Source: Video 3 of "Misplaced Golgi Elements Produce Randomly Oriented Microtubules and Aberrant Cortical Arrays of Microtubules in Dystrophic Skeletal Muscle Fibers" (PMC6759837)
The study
The authors compare microtubules and Golgi elements (small stacks of Golgi cisternae) in muscle fibers from wild-type mice and from mdx mice, which lack dystrophin and serve as a model of Duchenne muscular dystrophy. They film fluorescent microtubule markers in live fibers and also stain fixed fibers.

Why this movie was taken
It is one of a set of live recordings of wild-type and mdx fibers. It shows a single mdx fiber from the flexor digitorum brevis, a foot muscle, isolated with collagenase and kept at 37°C. The muscle was electroporated with a GFP-tubulin plasmid, so green reports α-tubulin, the building block of microtubules. Single confocal view, one panel, with the long axis of the fiber parallel to the long side of the image. 93 frames per minute (about 0.65 s apart), for about 2 min; clock at top left. Scale bar 7.5 µm.

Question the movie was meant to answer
How are microtubules arranged in a living mdx fiber, and what, if anything, do they do over two minutes?

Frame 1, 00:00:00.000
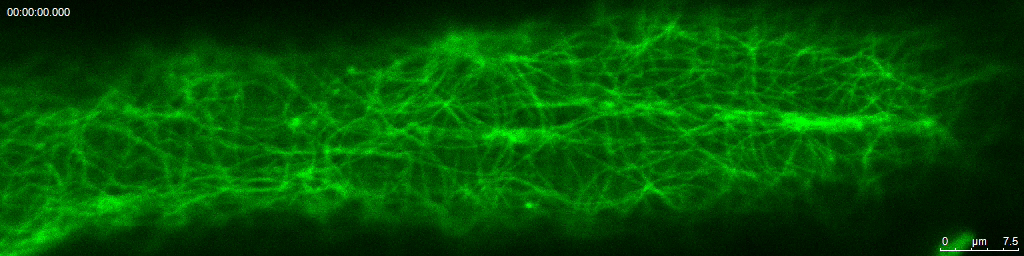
This muscle fiber has no single centrosome organizing its microtubules. In other work on mouse fibers, microtubules grow from Golgi elements and from nuclear envelopes scattered through the cell, forming a lattice beneath the sarcolemma that carries traffic and bears load. Dystrophin, which links the cortex to the membrane complex, also binds microtubules and helps guide them into a grid of longitudinal and transverse tracks; this mdx fiber lacks it. GFP-tubulin enters polymer as microtubules grow, while unassembled subunits leave a diffuse haze, so filaments can be followed as they lengthen, shrink or stay put.

At time zero the fiber holds a dense, polymerized network with little grid order. Thin microtubules, single or in small bundles, run obliquely, curve and cross at many angles. Several converge on star-like foci, which are probably nucleation sites on Golgi elements, although no Golgi marker is present and crossings could look similar. Thick, bright stretches run along the fiber axis, most strongly near its tapering end; these are probably bundles of many microtubules, and in the close-up finer strands fan away from one toward the fiber edge. One frame cannot show polarity or turnover: the coming two minutes test whether individual filaments grow while the bundles persist.

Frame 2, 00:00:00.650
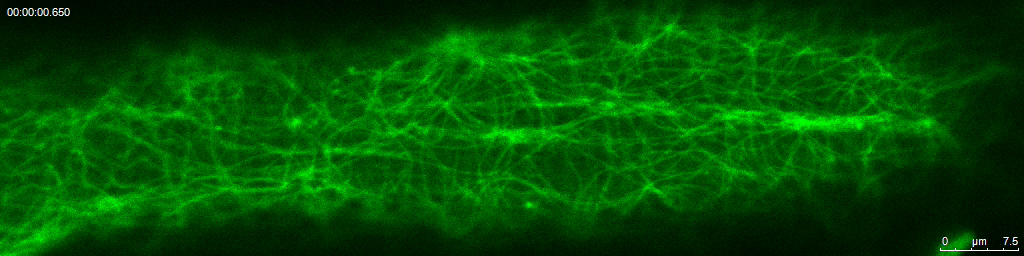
The microtubule lattice holds its arrangement over this first 0.65 s, as expected if polymer turns over by slow end growth and shrinkage rather than by whole-network rearrangement. The star-like foci, the oblique crossings and the thick longitudinal bundle near the tapering end all keep their places, and the finer strands fanning from that bundle still leave it at the same points. In other cells at 37°C, microtubule plus ends typically grow at roughly 0.1 to 0.3 µm per second, so a growing tip would add only about 0.1 to 0.2 µm here, too little to separate from noise. Small brightness differences along the bundle and its side strands are no larger than that noise, so they do not show tubulin being added or lost.

The fiber also neither contracts nor drifts noticeably, so later changes in single filaments can be judged against a steady framework. Whether the bundles are stable or turning over remains open.

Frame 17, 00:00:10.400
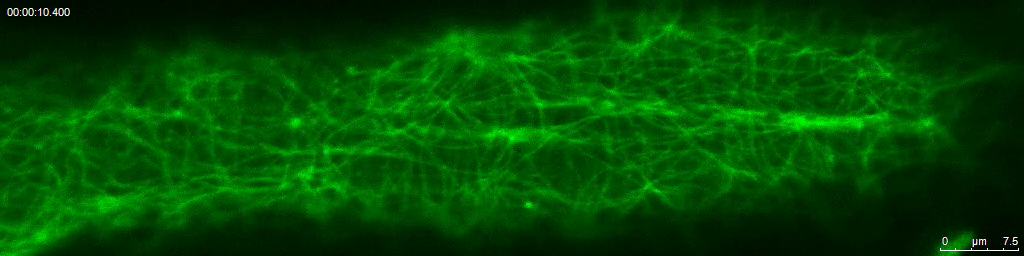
The mdx fiber keeps its bundled framework for nearly ten seconds, while change, if any, is confined to the finest microtubules. The thick longitudinal bundles, the star-like foci and the main oblique strands stay in place, so neither sliding nor wholesale disassembly is under way. At the growth rates quoted earlier, a plus end could now have advanced 1 to 3 µm, enough to resolve in sparse areas. Beside the bundle near the tapering end, faint strands between the two main side branches look more distinct late in the interval. These may be microtubules growing along or beside existing ones, but lateral movement or a slight focus shift could look the same, and no single tip can be followed confidently.

Persistent bundles need not be made of static polymer: individual microtubules could grow and shorten inside them while neighbours preserve the overall path. Uniform GFP-tubulin labelling would hide such exchange.

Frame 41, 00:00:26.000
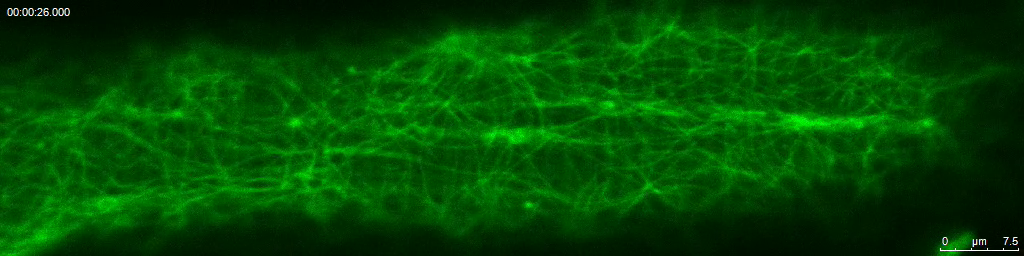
The mdx fiber now shows turnover among its fine microtubules, while the thick bundles hold their course. Between the bundle near the tapering end and the fiber edge on the side of the cortical cluster, a strand running along the fiber axis starts to lose its outer end: from about 23 s the end draws back steadily, by roughly 1.5 µm by 26 s. Neighbouring strands keep their contrast, which a focus change would not easily allow. A microtubule, or the last member of a small bundle, has probably switched from growth to rapid shortening, the catastrophe of dynamic instability; a retreat near 0.4 µm per second is fast for growth but ordinary for shrinkage.

On the other side of the bundle, a transverse strand about 2 µm long that was present from the first frame is also lost by about 23 s. It fades along its length almost at once, so shortening is less certain there and bending out of plane could contribute. The bundle keeps its outline and blunt end, and its main side branches persist. The bundles probably provide lasting tracks while single microtubules explore the spaces between them; exchange within the bundles remains hidden.

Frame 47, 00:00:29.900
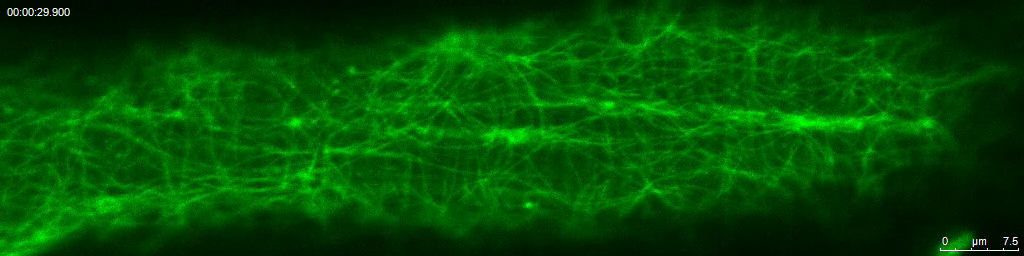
The mdx fiber holds its bundles steady over these four seconds while at least one fine microtubule keeps shortening. The strand along the fiber axis between the tapering-end bundle and the fiber edge on the cortical-cluster side draws its end back by a further micrometre or slightly more, at about the same 0.3 to 0.4 µm per second as before. The retreat is directional and continuous, and the strands crossing it stay in view, so depolymerization from one end fits better than a shift in focus. Growth at the quoted rates would add only about 0.4 to 1.2 µm, hard to resolve where filaments cross densely. The longitudinal bundles, their side branches and the star-like foci keep their places.

In the part of the fiber farthest from the tapering end, fine strands vary in contrast but keep their paths, and much of this region lies slightly out of focus, so this is weak evidence for turnover. There, a curved microtubule or small bundle still arches along a tubulin-poor space several micrometres wide, suggesting a lasting path, possibly around an organelle that excludes tubulin, although nothing here identifies one.

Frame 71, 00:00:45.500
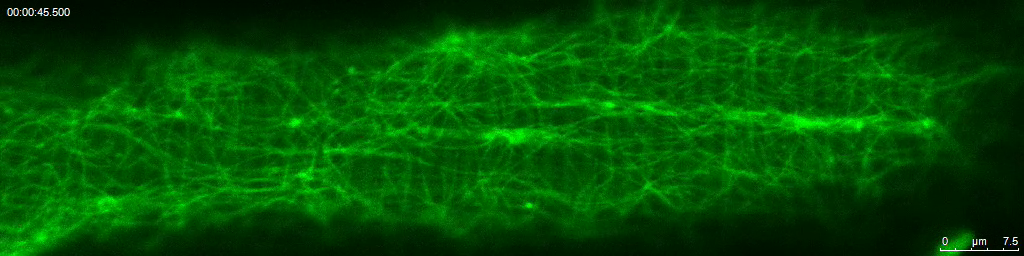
The mdx fiber keeps its anchored foci and bundles while a fine microtubule between them shrinks and then grows again. The strand that was shortening near the tapering-end bundle stops retreating at about 34 s, after losing about 3.5 µm in all. Its end then advances along the same path by about 1 µm by 45.5 s, near 0.1 µm per second. Fast shortening followed by slower regrowth is the signature of dynamic instability with a rescue, and fixed neighbouring strands make a focus change a poorer explanation. Near the cortical cluster, an oblique strand about 2 µm long is also lost in sequence along its length between about 36 and 41 s.

Between the cortical cluster and the longitudinal bundles, a star-like focus holds its centre while its thin arms vary in contrast, and an oblique strand from a neighbouring node fades by about half near 45 s; tilt out of plane could do this too. The bright polymer patch beside the focus neither spreads nor moves. A fixed centre with changeable arms fits a stationary nucleation or anchoring site, probably a Golgi element, without excluding a stable crossing. Which end of the regrowing strand is the plus end is an inference from its behaviour.

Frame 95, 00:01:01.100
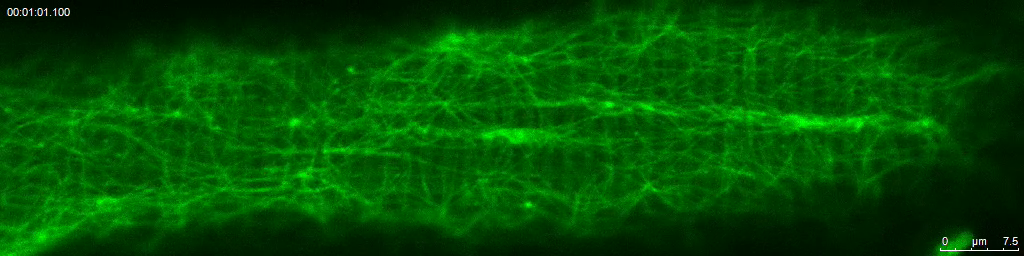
The mdx fiber builds a new transverse track at one edge while its longitudinal bundles hold still. At the fiber edge opposite the cortical cluster, beyond the central bright patch, a short transverse strand emerges and its inner end moves away from the edge by about 1.2 µm between 51 and 61 s, close to 0.12 µm per second. The signal of the fiber as a whole is steady over these seconds and the neighbouring oblique bundle is unchanged, so microtubule growth, perhaps of several microtubules together, explains this better than focus. Near the tapering-end bundle, the strand that had regrown extends to about 52 s and then shortens again by roughly 1.5 µm by about 60 s, a second cycle of growth and loss on one path.

Between that bundle and the fiber edge on the cortical-cluster side, a faint strand beside a dominant transverse one gains contrast from about 50 s, so that two run side by side, less than 1 µm apart and 2 to 3 µm long. No tip is seen advancing there, and splaying or a focus shift could do it. Transverse tracks thus still form in this fiber without dystrophin, probably through other attachments, though sparsely among oblique strands. The bundle shows no net extension.

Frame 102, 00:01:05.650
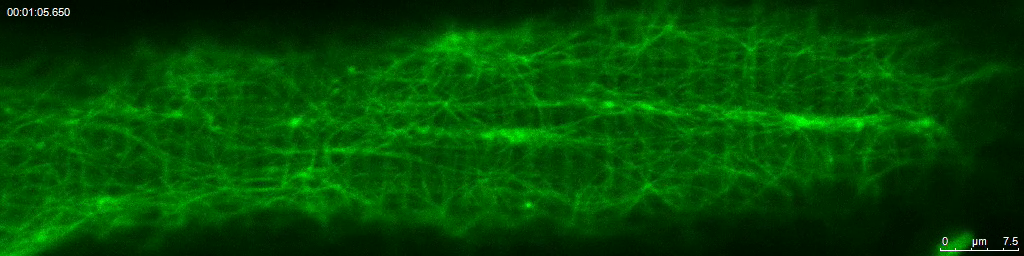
The mdx fiber keeps its framework through these four and a half seconds while a few fine microtubules continue to lengthen. Just beyond the cortical cluster, a strand along the fiber axis moves its end toward the taper by roughly 0.7 µm, at nearly 0.2 µm per second, and the new transverse strand at the opposite edge gains a further 0.4 µm or so. Both continue advances already under way, within or close to the quoted growth rates, so growing microtubules are a good explanation although each step is small. The star-like focus between the cluster and the longitudinal bundles holds its centre and its strongest oblique arm, while its weaker arms fade and sharpen without a consistent direction. Many neighbouring strands soften together late in the interval as the signal drops, which suggests a slight focus change rather than disassembly.

Beside the bright polymer patch, faint transverse bands repeat at just under 2 µm and keep their spacing. This is close to a sarcomere length, so the bands probably reflect short transverse microtubules or soluble tubulin arranged by the myofibrils. Their constancy argues against contraction here, and suggests that the contractile lattice can still impose some local order without dystrophin.

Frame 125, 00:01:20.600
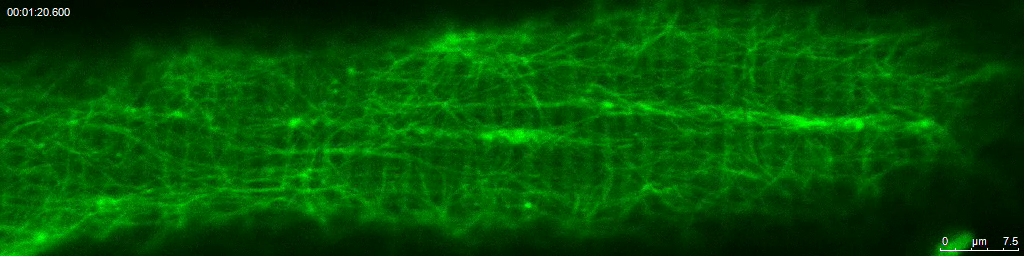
The mdx fiber now shows fine microtubules lengthening in several places while its longitudinal bundles hold still. Below the tapering-end bundle, a thin curved strand leaves the bundle and extends toward the fiber edge; its end advances about 1 µm between 65 and 80 s, at 0.06 to 0.08 µm per second. Between the central patch and the tapering-end bundle, a second strand appears at about 70 s and its end has moved more than 1 µm toward the taper by 80 s, near 0.1 µm per second. The transverse strand at the fiber edge also keeps extending inward. These rates lie at or just below those quoted, so assembly at plus ends is the best explanation. A tilted filament crossing a drifting focal plane could imitate it, but the whole signal dips to about 75 s and recovers by 80 s while the ends keep moving the same way.

That shared dip, seen in bundle, side strands and haze together, is probably optical. Faint sarcomere-spaced bands become clearer along more of the fiber by the end, while the star-like focus below the cortical cluster stands out less; a slightly different plane could cause both. The bundle near the tapering end keeps its blunt tip, with no net extension or loss.

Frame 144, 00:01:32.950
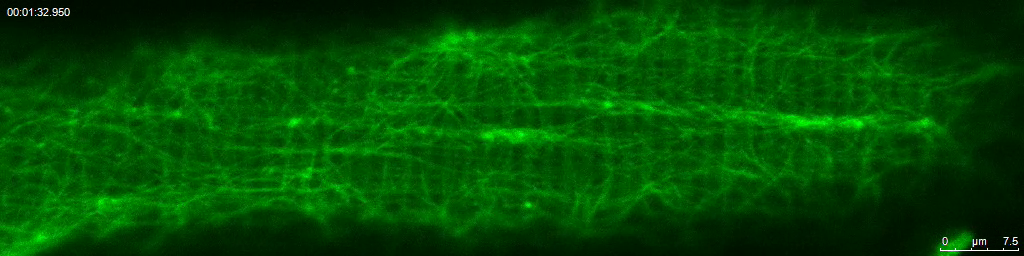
The mdx fiber continues to extend fine microtubules while its anchored framework stays put. Between the central patch and the tapering-end bundle, the strand that appeared at about 70 s moves its end toward the taper by another micrometre, at just under 0.1 µm per second, on a nearly straight path. The transverse strand at the fiber edge opposite the cortical cluster lengthens inward by a similar amount at a slightly lower rate. Their steady, separate advances in different directions fit plus ends growing on their own paths better than one change of focus, although a tilted filament can still mimic slow growth.

Between the cortical cluster and the bright longitudinal patch, an oblique strand about 4 µm long, running from a node across a thin longitudinal track, is distinct at 80 to 85 s and faint again by about 89 s. It had brightened only as the shared signal recovered, and it returns to roughly the level it had before, so this is a brief rise in visibility rather than good evidence that lasting polymer was lost. The star-like focus on the same track keeps its centre, and its lower arms look at least as clear by the end, which supports the view that its earlier fading was optical. The longitudinal bundles again show no net change.

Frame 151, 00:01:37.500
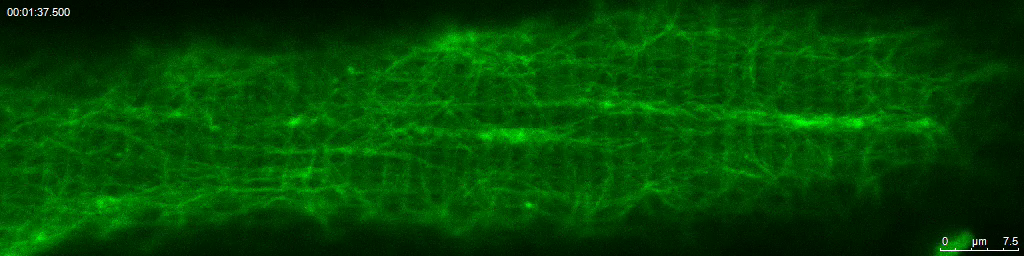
The mdx fiber keeps its framework through these four and a half seconds while the slow lengthening of fine strands goes on. The strand between the central patch and the tapering-end bundle advances by a few tenths of a micrometre and reaches a bright crossing in the lattice, and the transverse strand at the fiber edge opposite the cortical cluster extends a little farther inward. At the quoted rates a plus end would add about 0.5 to 1.4 µm, so these advances are at the slow end. A crossing where a growing end meets older polymer may be where new microtubules join existing tracks, but this is a guess.

The star-like focus between the cortical cluster and the bright longitudinal patch holds its centre on the same thin longitudinal track. Its lower arm looks weaker by the end, but the last image is grainier and dimmer across the whole region, so this need not mean that microtubules shortened. The oblique strand from the nearby node stays at the low level it had before its brief brightening, and so does not favour polymer loss. The thick bundles and the sarcomere-spaced transverse bands keep their positions, so the fiber remains uncontracted while its main tracks persist.

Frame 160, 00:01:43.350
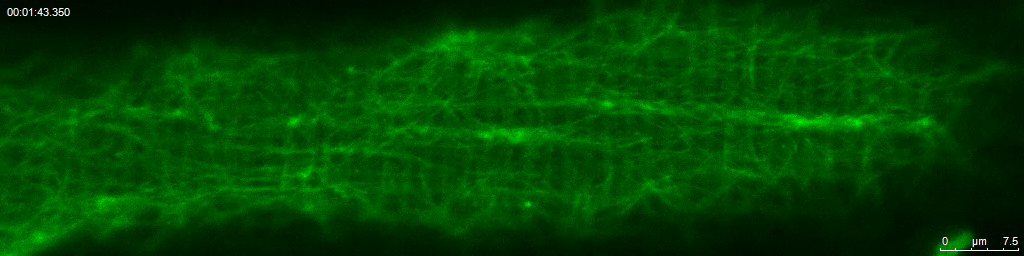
The mdx fiber keeps its microtubule framework through these six seconds, and the strand between the central patch and the tapering-end bundle completes its path to the bright crossing and passes slightly beyond it by about 100 s. Two other strands that had lengthened earlier lose contrast instead: the one near the cortical cluster and the outermost micrometre of the curved strand below the tapering-end bundle both fade between about 98 and 102 s. Rapid shortening could do this, but each fades along a micrometre or more almost at once and at nearly the same time, so a shared change in image quality or focus is as likely.

The star-like focus between the cortical cluster and the bright longitudinal patch holds its centre, and its lower arms fade and sharpen without a trend, so their weakening at 97.5 s was probably not lasting depolymerization. Just below the neighbouring node, a short strand along the fiber axis is distinct at 97.5 s and harder to trace afterwards. The first image is grainier and sharper throughout, which probably accounts for this. The bright patch, the thick bundles and the sarcomere-spaced bands keep their positions, again consistent with lasting tracks, though exchange inside them remains untested.

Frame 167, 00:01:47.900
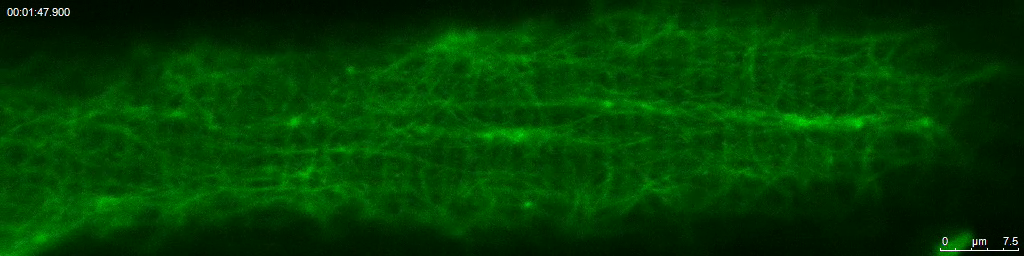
The mdx fiber keeps its framework, and what changes over these four and a half seconds is probably the depth being imaged rather than the polymer. In the region farthest from the tapering end, the tubulin-poor space beneath the arching strand becomes darker and better defined, and a faint curved strand traces its lower border from about 45 to 47 s before weakening again. That arc is roughly 3 µm long and becomes visible along most of its length within about a second. At the quoted growth rates a plus end would need ten seconds or more to build it, so an existing microtubule coming into focus, or bending into the plane, fits better than new assembly.

Microtubules bordering the space on two sides modestly support an organelle that excludes tubulin, perhaps the edge of a nucleus, but no marker confirms this. Fine longitudinal strands nearby soften by the end, again consistent with a focus shift. The thick bundles show no net change.

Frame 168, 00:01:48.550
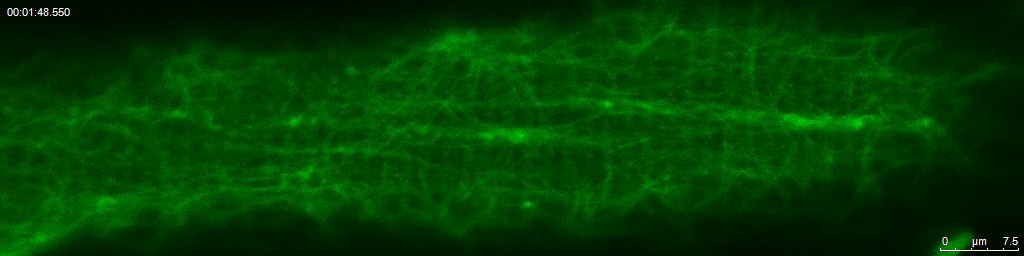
The mdx fiber leaves its microtubule lattice unchanged over this single 0.65 s step, during which a plus end would grow only about 0.1 to 0.2 µm at the quoted rates. Toward the end of the fiber away from the taper, the short, bright tubulin-rich stretches, the hooked strand beside them and the small tubulin-poor gaps above all keep their places. A faint transverse strand running down toward one bright stretch looks more continuous, but it gains contrast along a micrometre or more at once. That is too fast for growth from one tip, and the region is blurred, so noise or a slight focus change explains it better.

The thick longitudinal bundles and the sarcomere-spaced bands also hold position, so the fiber is neither contracting nor sliding its tracks. This step adds no evidence for or against turnover inside the bundles.

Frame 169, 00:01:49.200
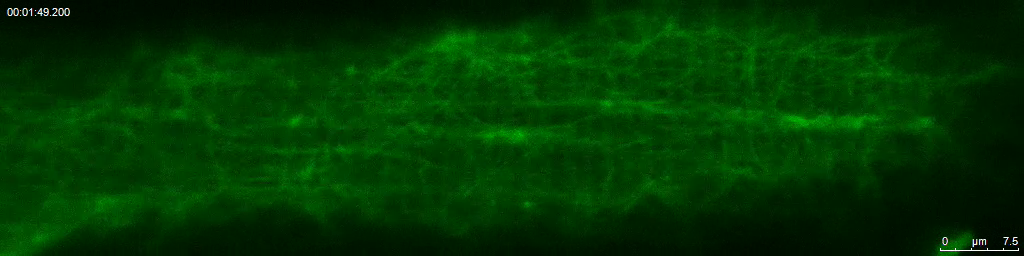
The mdx fiber almost certainly keeps its microtubules through this 0.65 s step, although many fine strands suddenly look weaker. The loss is graded across the fiber: the strip along the cortical-cluster edge dims by only about 7%, the middle by about 15% and the opposite edge by about 20%. That order follows the line-by-line scan, so the disturbance probably began while this image was being collected. In the region farthest from the tapering end, the arching strand above the tubulin-poor space fades along several micrometres at once, and the bright tubulin-rich stretch near the fiber edge dims without moving. The shortening seen earlier in this fiber ran at about 0.4 µm per second, far too slowly to remove such lengths. Depolymerization should also release GFP-tubulin into the surrounding haze, yet the haze dims too. A shift of focus partway through the scan explains this better.

The thick bundle near the tapering end, the central bright patch and the transverse strand beside the bundle all keep their positions, so the main tracks persist and the fiber shows no contraction. The step says nothing new about turnover inside the bundles.

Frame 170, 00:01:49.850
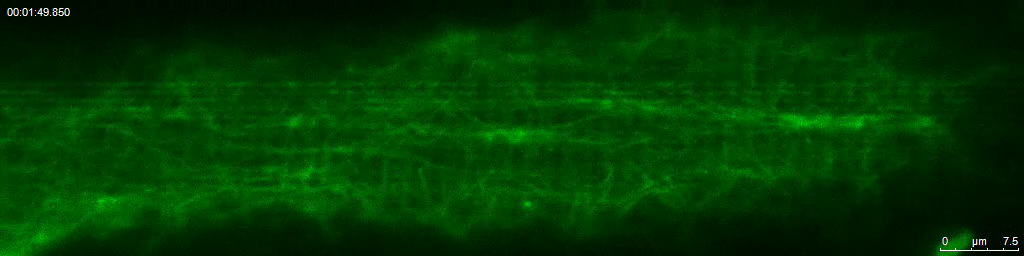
The mdx fiber passes through a brief change of imaging depth here, so the apparent rearrangement of its microtubules is not remodelling. The oblique lattice beneath the cortical-cluster edge is about 25% dimmer than before the disturbance and largely out of view along tens of micrometres. The opposite half of the fiber, scanned later in the same image, is already back to almost its earlier brightness, and its longitudinal strands, short transverse strands and sarcomere-spaced bands are visible again. Plus ends could add only about 0.1 to 0.2 µm in this time. Together with the dimming in the preceding image, this fits a focal excursion that lasted roughly one scan and ended about a third of the way through this one.

The straight, parallel lines crossing the fiber at that point are probably vibration of the scan as the plane returned, not new tracks, since they run along single scan rows and continue faintly past the tapering end.

The thick bundle near that end and the central bright patch keep their positions. Oblique strands joining the patch look clearer, suggesting that the network just off the earlier plane is also linked to these longitudinal tracks. In the lower half most filaments can still be matched to earlier ones.

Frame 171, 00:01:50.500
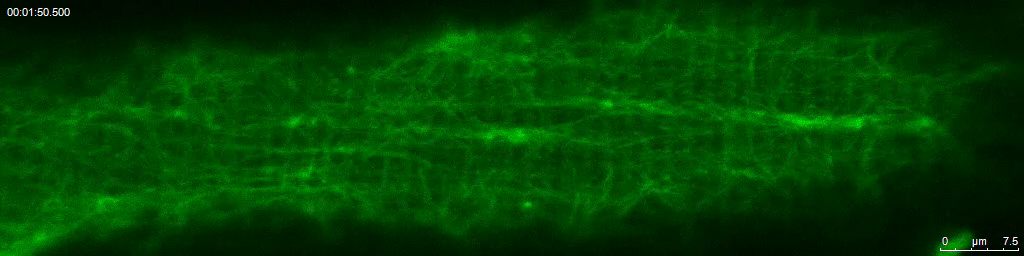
The mdx fiber's cortical microtubules were never lost: within 0.65 s the lattice beneath the cortical-cluster edge is visible again, with the cortical cluster and the oblique and transverse strands toward the tapering end back in their former places. Regrowing strands several micrometres long would take ten seconds or more at the quoted rates, so the imaging plane has moved back close to its earlier depth. Signal is now even across the fiber and back to its level before the disturbance. The straight lines have vanished, which supports reading them as a scan disturbance.

The plane may not have returned exactly, since longitudinal strands and sarcomere-spaced bands in the half away from the cortical cluster are a little clearer than before. The main strands can be matched one to one with earlier ones, but the faintest cannot. The central bright patch and the thick bundle stayed in place throughout, so they probably extend through some depth. The excursion therefore reveals stable tracks, with no sign of contraction or turnover.

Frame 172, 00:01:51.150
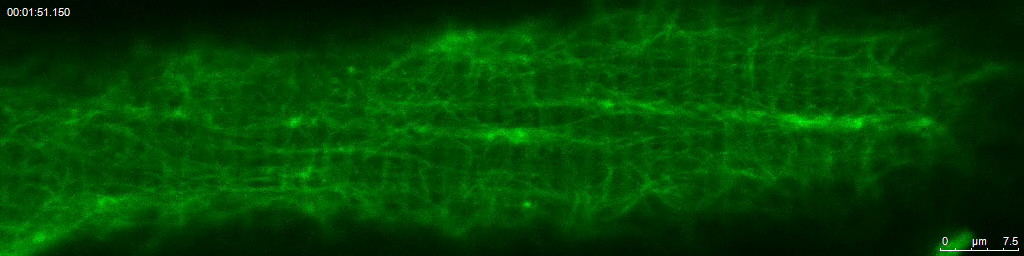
The mdx fiber keeps its main microtubule tracks, and the sharper filaments that appear across it within 0.65 s are almost certainly existing ones coming into better focus. Just below the bright central patch, a short curved strand about 2 µm long gains contrast along its whole length at once, and oblique strands in the lower half toward the tapering end also become clearer. Assembly from a tip would add only 0.1 to 0.2 µm in this time. Because the upper cortical lattice stays visible as well, the plane is probably still settling after its excursion.

Between the patch and the thin longitudinal track above it, tubulin-poor spaces roughly 2 µm long keep their places but show cleaner edges. Longitudinal tracks with faint transverse strands thus probably frame compartments filled by myofibrils or organelles, though no marker identifies their contents. The patch and thick bundle hold position, showing neither contraction nor net turnover.

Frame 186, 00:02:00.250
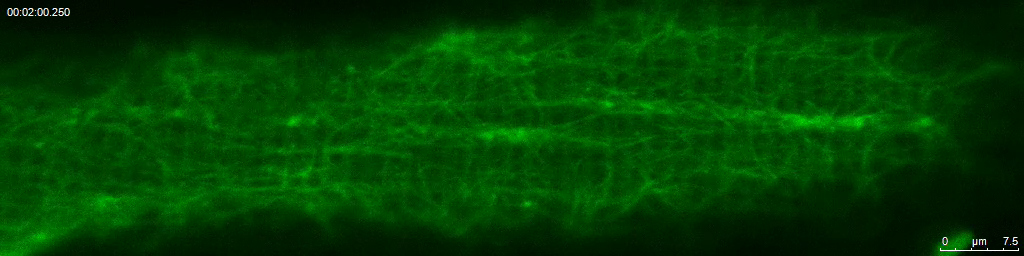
The mdx fiber ends the two minutes with the same main microtubule tracks, while its finest strands change over these last seconds mostly in ways focus could explain. In nine seconds a plus end could grow about 1 to 3 µm at the quoted rates. In the region farthest from the tapering end, a short transverse strand about 2 µm long grows clearer by about 57 s past the minute, then weakens; the image is sharper throughout at that moment, so part of this is optical. An oblique strand leaving the bright tubulin-rich stretch blurs early and stays indistinct. The surrounding haze and neighbouring filaments soften too, so a slow drift in depth fits better than disassembly, though partial turnover is possible.

The arching strand, central patch and thick bundle keep their places even after the focus excursion. This fiber without dystrophin therefore sustains lasting, disordered tracks, among which individual fine microtubules were seen earlier to lengthen and shorten over micrometres. Photobleaching a bundle or labelling growing tips would test whether its tubulin exchanges as well.

